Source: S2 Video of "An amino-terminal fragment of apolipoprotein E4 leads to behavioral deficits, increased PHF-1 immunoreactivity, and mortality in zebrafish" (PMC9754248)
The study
The authors add a recombinant, His-tagged fragment of human ApoE4 (residues 1-151), or the matching ApoE3 fragment that differs by one amino acid, to the medium of wild-type zebrafish embryos from 24 hours post-fertilization, and compare development, survival, tissue staining and behavior with untreated controls.

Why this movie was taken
It is a raw recording from the touch-evoked movement response test. The caption says the fish was treated with the ApoE4 fragment (25 µg/ml in this test); S3 Video has the same caption. A single larva, 72 hours post-fertilization, is in a round glass-bottom dish (14 x 14 mm) of E3 medium after 2 min of acclimation. It is filmed with a Moticam camera under an LED ring light, with no fluorescent marker. By protocol, recordings last 2 min and the larva is tapped lightly with a blunt probe every 15 s. No clock or scale bar is printed; whether the file covers the full 2 min is unsure.

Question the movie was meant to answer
Does this larva move when touched, how often, and how far and for how long?

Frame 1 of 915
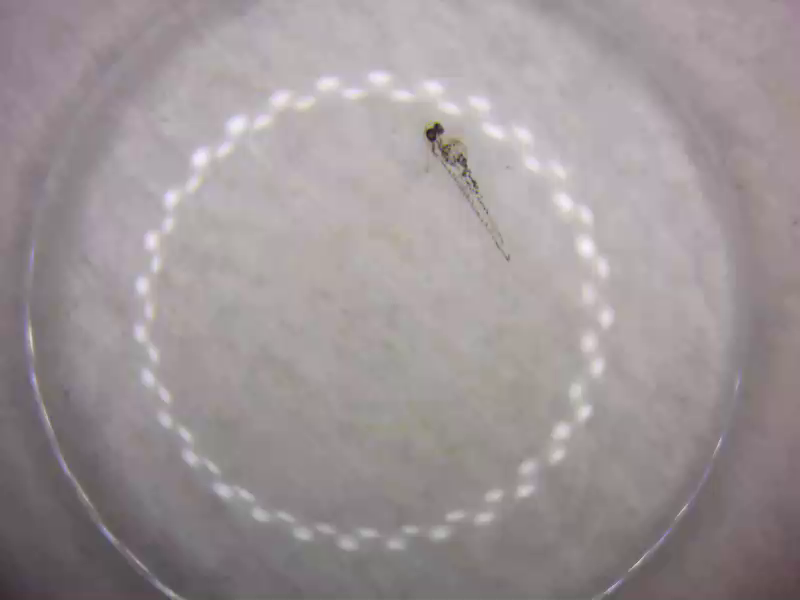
The touch-escape circuit of a 72-hour zebrafish larva is at rest here, or at least between movements; a single frame cannot separate these. In normal larvae, a touch excites trigeminal sensory neurons in the head or Rohon-Beard neurons in the trunk and tail. They drive hindbrain reticulospinal neurons, including the Mauthner cells, and spinal interneurons. Motor neurons then contract the trunk muscle on one side, bending the body within milliseconds, and alternating contractions carry the fish away. At this age larvae swim little on their own and mostly rest on the bottom, since the swim bladder is usually not yet inflated, so stillness before a touch is not a defect.

The experiment asks whether about two days in the ApoE4 fragment has weakened this response. A failure could lie in sensation, central relay, motor output, muscle or general health, and the movie alone cannot say which.

The larva has hatched and has a basic body plan suited to swimming: dark, pigmented eyes, melanophores along the trunk and a straight, extended tail. Its pale yolk bulges to one side, so it is probably lying rolled partly onto its flank. Heartbeat and subtle edema cannot be judged at this resolution, and no probe is visible yet.

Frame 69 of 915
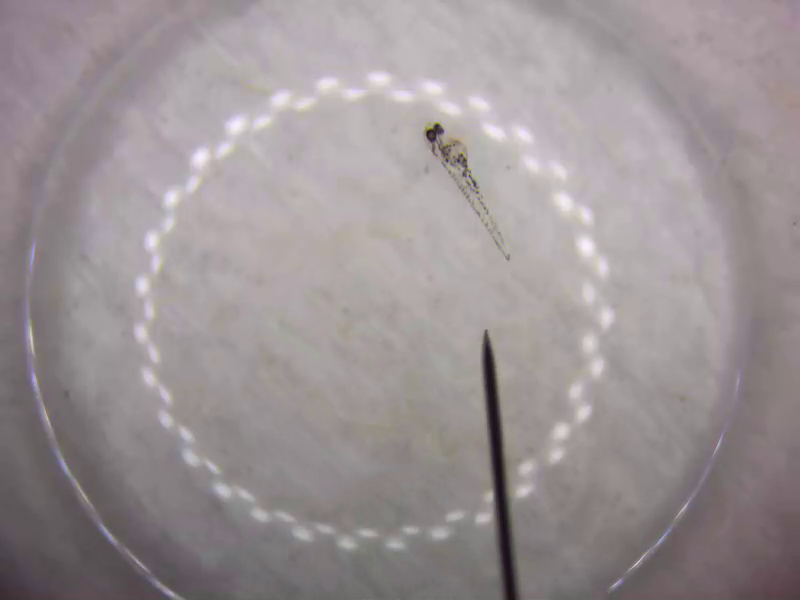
The larva's motor system stays quiet through this first interval: head, yolk and tail tip hold the same place and angle in every sampled frame, so the animal was at rest rather than caught between swims. A brief twitch that returned to the same posture could still have been missed. Rest without a stimulus is ordinary at this age and says nothing yet about the ApoE4 fragment.

The probe has now come into view, with its tip about half a body length from the tail, but no meniscus surrounds it, so it is probably still above the water. The touch neurons have not been stimulated, and this is not a failed response. The larva also shows no visible reaction to the approach. Its eyes are already working to some degree at 72 hours in normal larvae, but a small moving shadow may be too weak a stimulus, and lateral-line hair cells would have little to sense before the probe breaks the surface. If the probe reaches the tail, Rohon-Beard neurons would probably be the first to fire, and in normal larvae tail touch usually drives forward swimming.

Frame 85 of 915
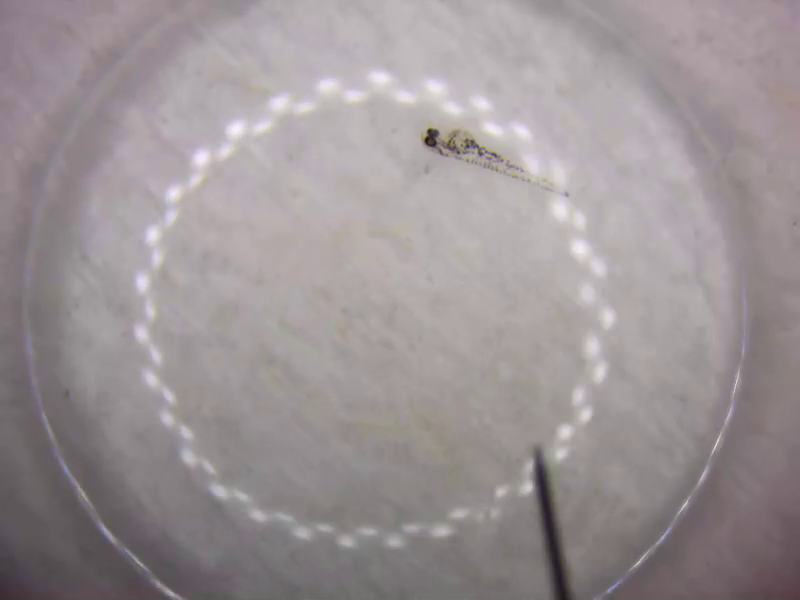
The larva makes no escape swim to this first touch. The probe reaches the tail tip while the body is still in its resting posture. As the probe pushes on, the tail swings away through about 40 degrees, while the head stays almost in place. The trunk is straight in every sampled frame, with no C-bend or undulation, and the larva stays in its new orientation after the probe withdraws. The swing follows the probe's path, so it was probably mostly passive pushing. A weak tail contraction could have helped, and a brief twitch may have fallen between frames.

In normal larvae at this age, tail touch usually drives a fast swim of several body lengths. Here the circuit produced no travel, despite what looks like firm contact. That fits a weakened response, but one trial cannot separate poor sensation, relay or muscle force from general ill health or ordinary trial-to-trial failure, nor tie it to the ApoE4 fragment.

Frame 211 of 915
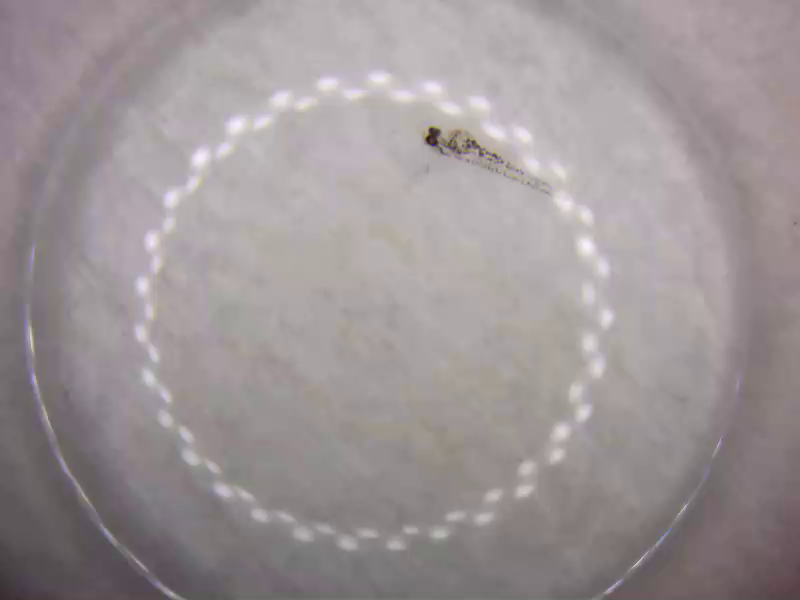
The larva stays at rest after the first touch, with no delayed swim. With the probe gone, its head, yolk and trunk hold the same place and angle in every sampled frame, and it does not leave the orientation into which its tail was pushed. The tail tip is now lost in the lamp's glare, so a small flick there could be missed, as could a brief twitch between frames.

In normal larvae, touch-evoked escape starts within tens of milliseconds and is over within a second or so. This later quiet therefore mainly rules out a slow or late response that carried the fish away. It adds little about where the circuit may have failed, because a healthy larva at this age would also rest between taps. Stillness alone cannot separate an unresponsive larva from a moribund one, since the heartbeat is not resolved. The next touch will be more informative, especially if the head is tapped.

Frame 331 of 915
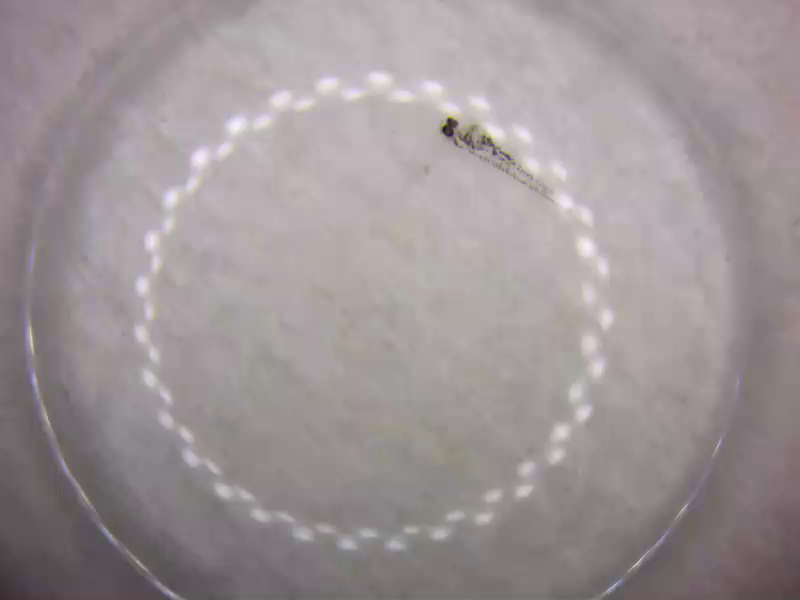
The larva again makes no escape swim, this time to a touch on its head. The probe comes to rest just in front of the snout, then meets it, and head and tip move together by about a fifth of a body length while the body turns roughly 10 to 15 degrees. When the probe withdraws, the head springs or drifts partway back, leaving it about a seventh of a body length from where it began. The trunk is straight throughout, and the larva then holds this position. The head never outruns the tip, so the shift was probably a passive push; a brief bend between frames could have been missed.

In normal larvae, head touch excites trigeminal neurons, which recruit the Mauthner cells and their hindbrain homologues for a strong turn and swim away. In wild-type larvae of 6-8 days, a water jet at the ear evoked an escape bend in about 98% of trials (PMC8503961), though those fish are older and the stimulus differs. Both sensory entrances have now failed to produce travel. A fault limited to Rohon-Beard neurons becomes less likely, and a shared problem in relay, motor output, muscle or general health more likely. Two trials without a control still cannot tie this to the ApoE4 fragment.

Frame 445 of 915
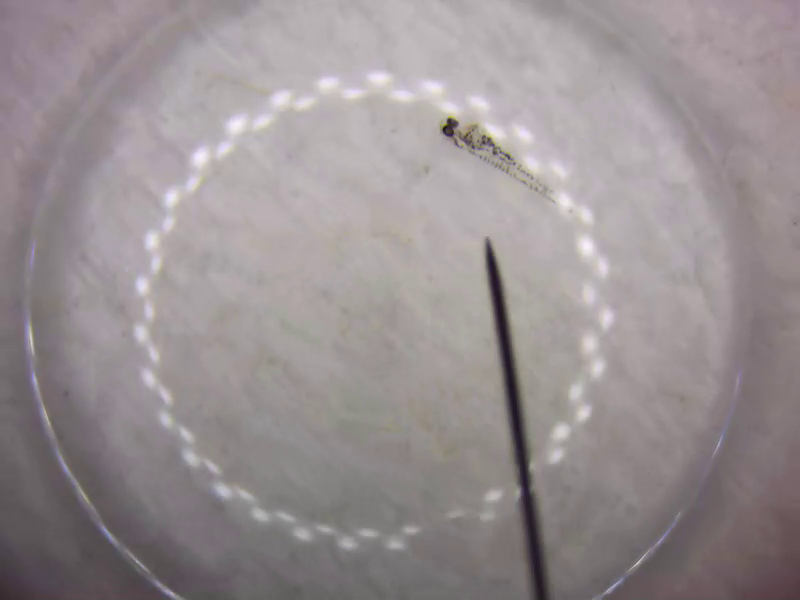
The larva's swimming circuit stays silent after the head probe: its head, yolk and trunk keep the same place and angle in every sampled frame, so no delayed swim carried it away. As after the first touch, this quiet says little about where the response fails, and a brief twitch could still have been missed.

The probe has now returned, with its tip about half a body length from the side of the rear trunk, so the skin touch neurons have not yet been stimulated and a third trial has not begun. The larva shows no visible reaction to the approach.

The long rest does make one explanation less likely. The larva has made no visible swim in this movie, so muscle tired by an earlier escape is unlikely to explain a failure at the next touch. If the probe meets the trunk, Rohon-Beard neurons there would test a third region of skin.

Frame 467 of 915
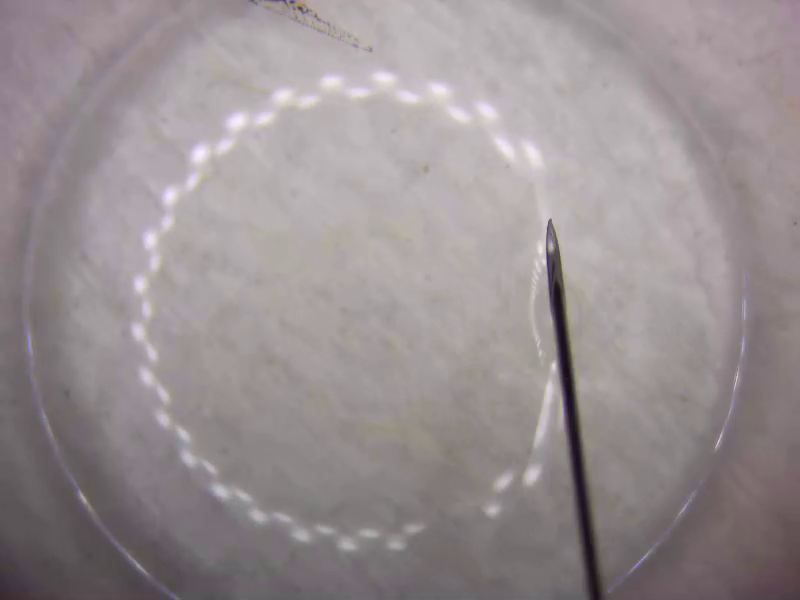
The larva now makes its first clear escape swim, so its touch-to-muscle pathway can work. The probe comes to the tail tip and stays at or beside it for several sampled frames while the body lies still. It then shifts the tail sideways, turning the body slightly, and by the next sampled frame the larva has shot head-first about 1.7 body lengths, its head leaving the view. The probe stayed behind, so this was active swimming, not pushing. The bends themselves fell between frames.

Most likely, Rohon-Beard neurons in the tail fired and drove hindbrain and spinal circuits to produce alternating trunk contractions. This corrects my earlier leaning: complete motor or muscle failure and a moribund state are ruled out. Unreliable responding or a raised threshold fits better, since a similar tail push failed before and this swim followed the push rather than first proximity. Even wild-type larvae of 6-8 days failed to bend in some tail-stimulated trials (PMC8503961), so one earlier failure is not abnormal in itself. Contact force is unknown, and without a control neither can be tied to the ApoE4 fragment.

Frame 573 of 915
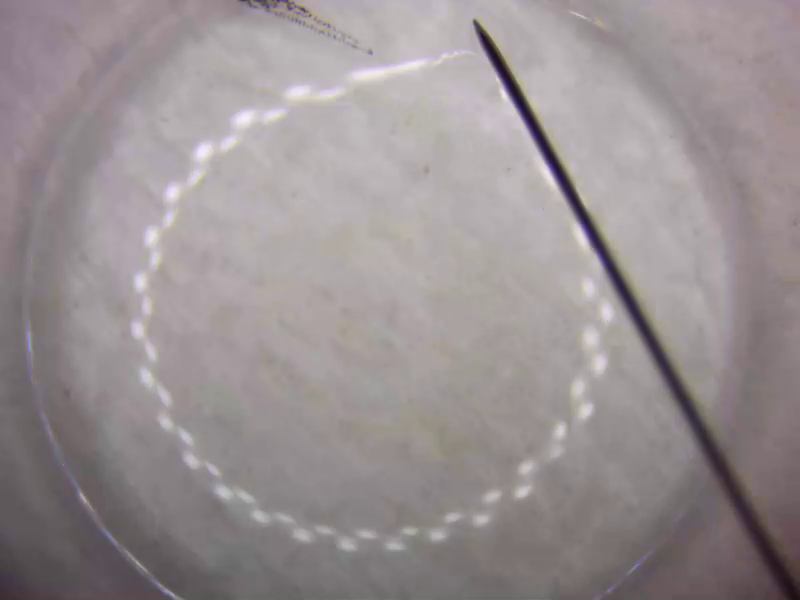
The larva is at rest again after a single short bout. Its tail keeps nearly the same place and angle in every sampled frame, so the swim ended almost as soon as it was first seen, with no visible second bout. In normal larvae at this age, spinal swimming circuits fall silent within about a second of a touch, so this stop is ordinary. The short distance is hard to interpret: the head is out of view and probably near the dish wall, which may have blocked a longer swim. Small head, jaw or fin movements would also be missed.

The probe has returned, with its tip roughly two thirds of a body length from the tail, so no new touch has been delivered. The tiny tail shift as it enters is probably refraction from the dented water surface, not a muscle twitch. With one swim already made, the next touch tests whether the escape repeats, though after this long rest muscle fatigue would be an unlikely reason for failure.

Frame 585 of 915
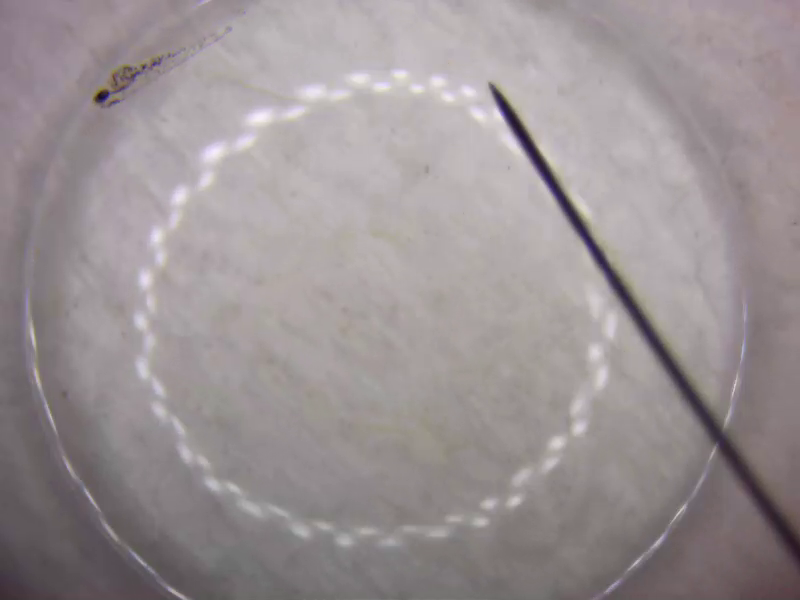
The larva answers this touch with a second escape swim, so its touch-to-muscle pathway works repeatedly. The tail lies still until the submerged probe tip reaches it. By the next sampled frame the larva has moved head-first about one body length and turned roughly 45 degrees, ending near the dish wall while the probe stays behind. It then covers about another fifth of a body length, and in this last stretch the rear half of the tail is caught curved toward the wall before straightening again. That is probably the last tail beat of the bout, although the wall could have bent the tail. The first, strongest bends fell between frames.

Rohon-Beard neurons in the tail probably triggered this bout through hindbrain and spinal circuits. The turn may have been steered by uneven trunk contractions or forced by the wall, which also makes the short distance a poor measure of swimming strength.

This time no clear tail push came first, so a steadily high threshold now fits less well than variable responding. Two swims after two apparent failures could also reflect different contact force or rising arousal; neither implicates the ApoE4 fragment.

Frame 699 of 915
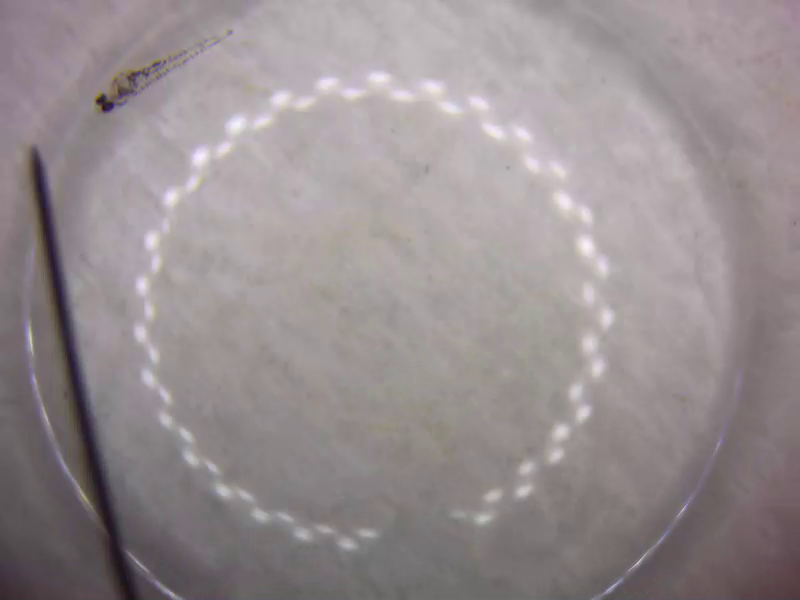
The larva returns to rest after its second escape, with no further swim. Soon after the bout, the head shifts very slightly and both dark eyes become visible where one dominated before. The body has therefore probably rolled off its flank, either in the last moments of the bout or as it settled against the wall. In normal larvae, inner-ear balance circuits help right the body, so this may be active righting, but passive settling would look much the same. Head, trunk and tail then hold still, so the movement was brief and its ending ordinary for this age.

The probe has returned from the head side, its tip still roughly half a body length from the snout, so no new touch is visible. The larva shows no visible reaction to the approach. If the head is touched, trigeminal input gets a second test: both swims so far followed tail stimulation, and the earlier head touch, which visibly displaced the head, produced none.

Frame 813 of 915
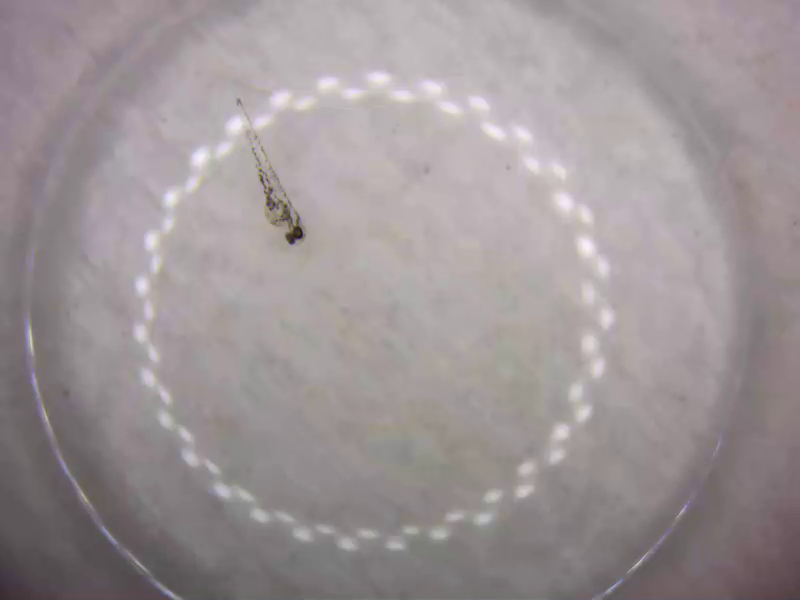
The larva makes no visible escape swim to this second head touch; the probe drags it off the wall instead. The tip meets the snout and first nudges the head sideways. As the probe then draws back toward open water, the head travels with it for about one and a half body lengths, staying within roughly a tenth of a body length of the tip in every sampled frame. The trunk and tail trail behind, swinging the body round by about 85 degrees. When the probe finally pulls away, the larva stops where it is left. An escape would have carried the head away from the tip, so the displacement is probably passive: the head caught on the probe or was drawn along in the water moving with it. A weak contraction hidden in this motion cannot be excluded.

After release, the second eye comes into view, so the body rolls slightly, by righting or simple settling, and then rests for the remaining frames. In normal larvae, trigeminal neurons excite Mauthner cells and their homologues within tens of milliseconds. Two head touches have now failed where two of three tail touches succeeded. A weaker head-evoked route is possible, but so are differing contact and chance; without controls, none shows an ApoE4 effect.

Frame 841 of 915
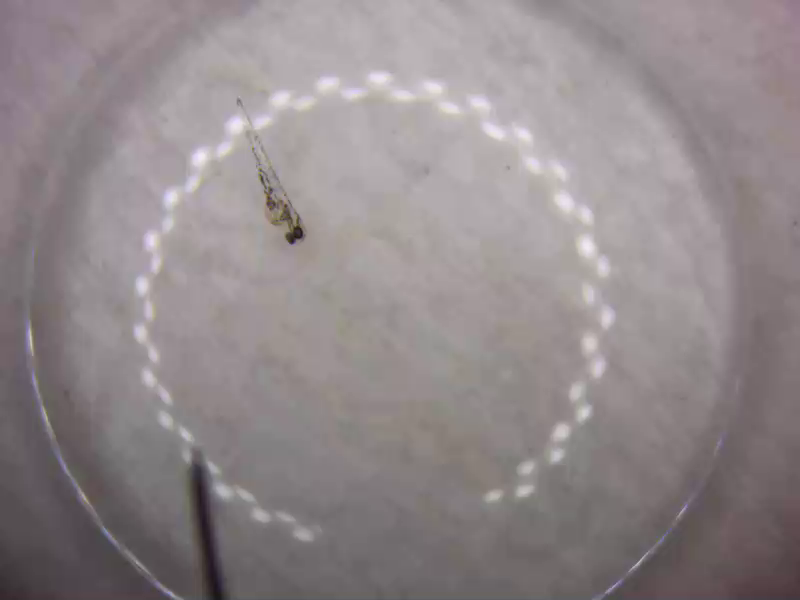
The larva stays at rest after being dragged and released. Its head, yolk and tail keep the same place and angle in every sampled frame, so the head touch led to no delayed swim. In wild-type larvae of 6-8 days, escape bends start within about 20 milliseconds of a jet at the ear (PMC8503961), so this long quiet confirms that the last head touch failed to make the larva swim away, although small fin, jaw or eye movements could be missed.

The probe has just come back into view, with its tip about one and a half body lengths from the head and no sign yet that it has broken the water surface. The touch neurons have not been stimulated, so this stillness is not a failed response. The larva shows no visible reaction to the probe's arrival, as in earlier approaches, which agrees with contact, rather than sight at a distance, being what has driven its swims.

The larva now lies away from the wall with open water ahead. If the next touch evokes a swim, its length would reflect motor output better than the two tail-evoked bouts, which the wall may have cut short.

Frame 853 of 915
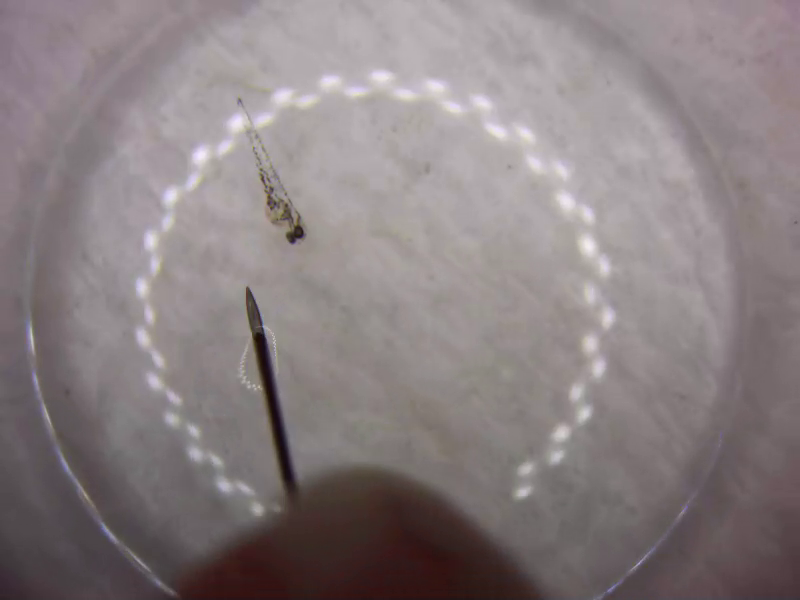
The larva stays at rest as the probe breaks the water surface, keeping the same head, yolk and tail position and angle in every sampled frame. The tip is now slightly under half a body length from the snout, so the touch neurons have not been stimulated and this is still not a failed response.

The meniscus around the probe appears only in the latest frame, so earlier stillness in this approach did not test the larva's sensitivity to water movement. Now surface waves and flow could reach its lateral-line hair cells and inner ear, while the nearing shadow could reach its eyes. No swim is visible yet, but one frame after entry is too little to exclude a slightly later reaction or a brief twitch. Earlier entries at similar distances also evoked no swim, so contact still seems the more effective trigger. Trigeminal neurons would be first to respond if the tip reaches the head.

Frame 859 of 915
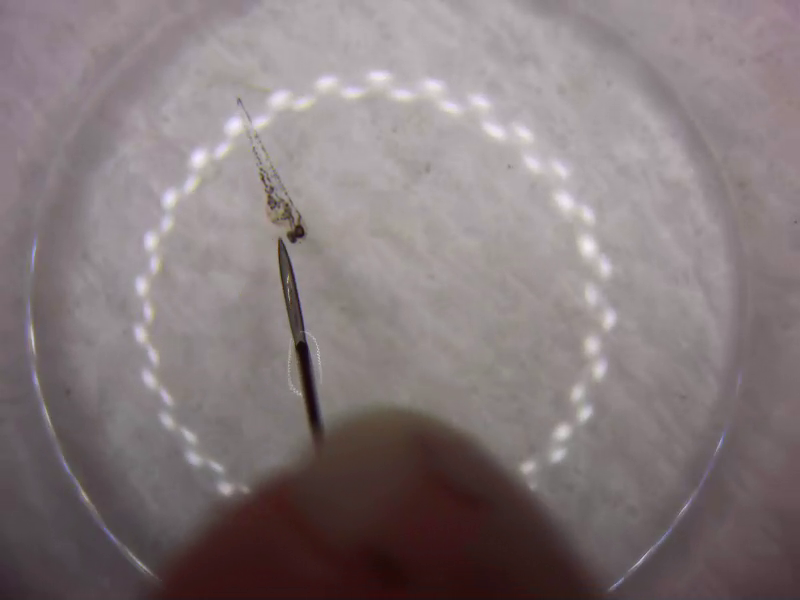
The larva still holds its resting posture with the probe almost at its head: head, yolk and tail tip stay in place in every sampled frame, with no bend, recoil or swim. The tip has swept in beside the near eye, on the yolk side, and now lies within about a tenth of a body length. Contact cannot be confirmed, because a view from above hides any difference in depth. The head has not been displaced, so trigeminal endings in its skin have probably been touched only lightly, if at all, and this is not yet a failed response.

The sweep should have sent more water past the head's lateral-line hair cells than entry did, yet the circuit stayed silent. That supports contact as the more effective trigger here, although both swims so far came from the tail. The two earlier head touches each displaced the head without evoking a swim, so even firm contact here may not be enough.

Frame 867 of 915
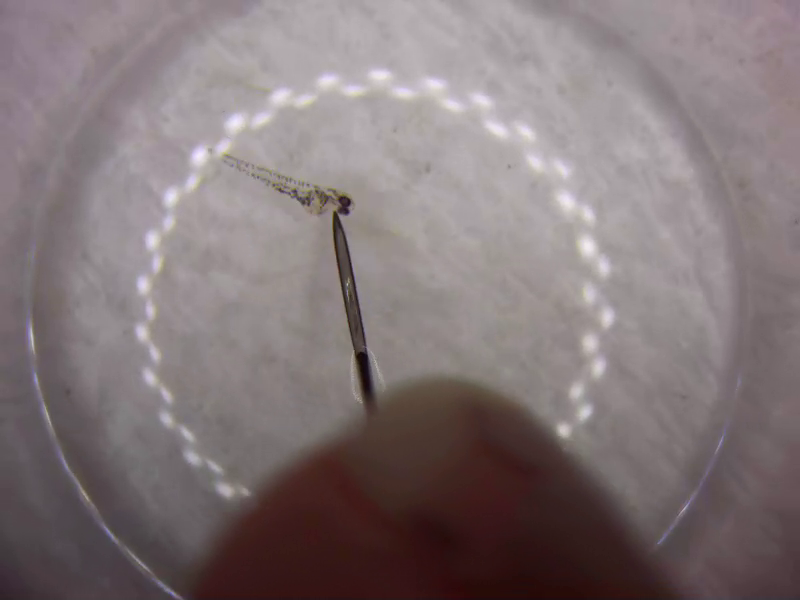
The larva is now firmly touched on the head but has not yet swum away. The probe first backs off slightly, then reaches the skin beside the near eye, next to the yolk, while the body is still at rest. Over the next sampled frames the head moves about 0.4 body length with the tip, and the body turns roughly 45 degrees around its middle, the tail swinging the opposite way. The trunk stays straight and the head never outruns the probe, so this is probably passive pushing, though a brief bend could have fallen between frames.

Trigeminal endings were very probably pressed. In normal larvae, Mauthner cells and their homologues answer within tens of milliseconds. If taps come roughly every 15 s, contact here has lasted several tenths of a second, so a prompt escape seems to have failed. A late one remains possible. Both earlier head touches also moved the larva without a swim, which fits a head-evoked route that is weak or rarely recruited, but neither this nor variable contact can be tied to the ApoE4 fragment.

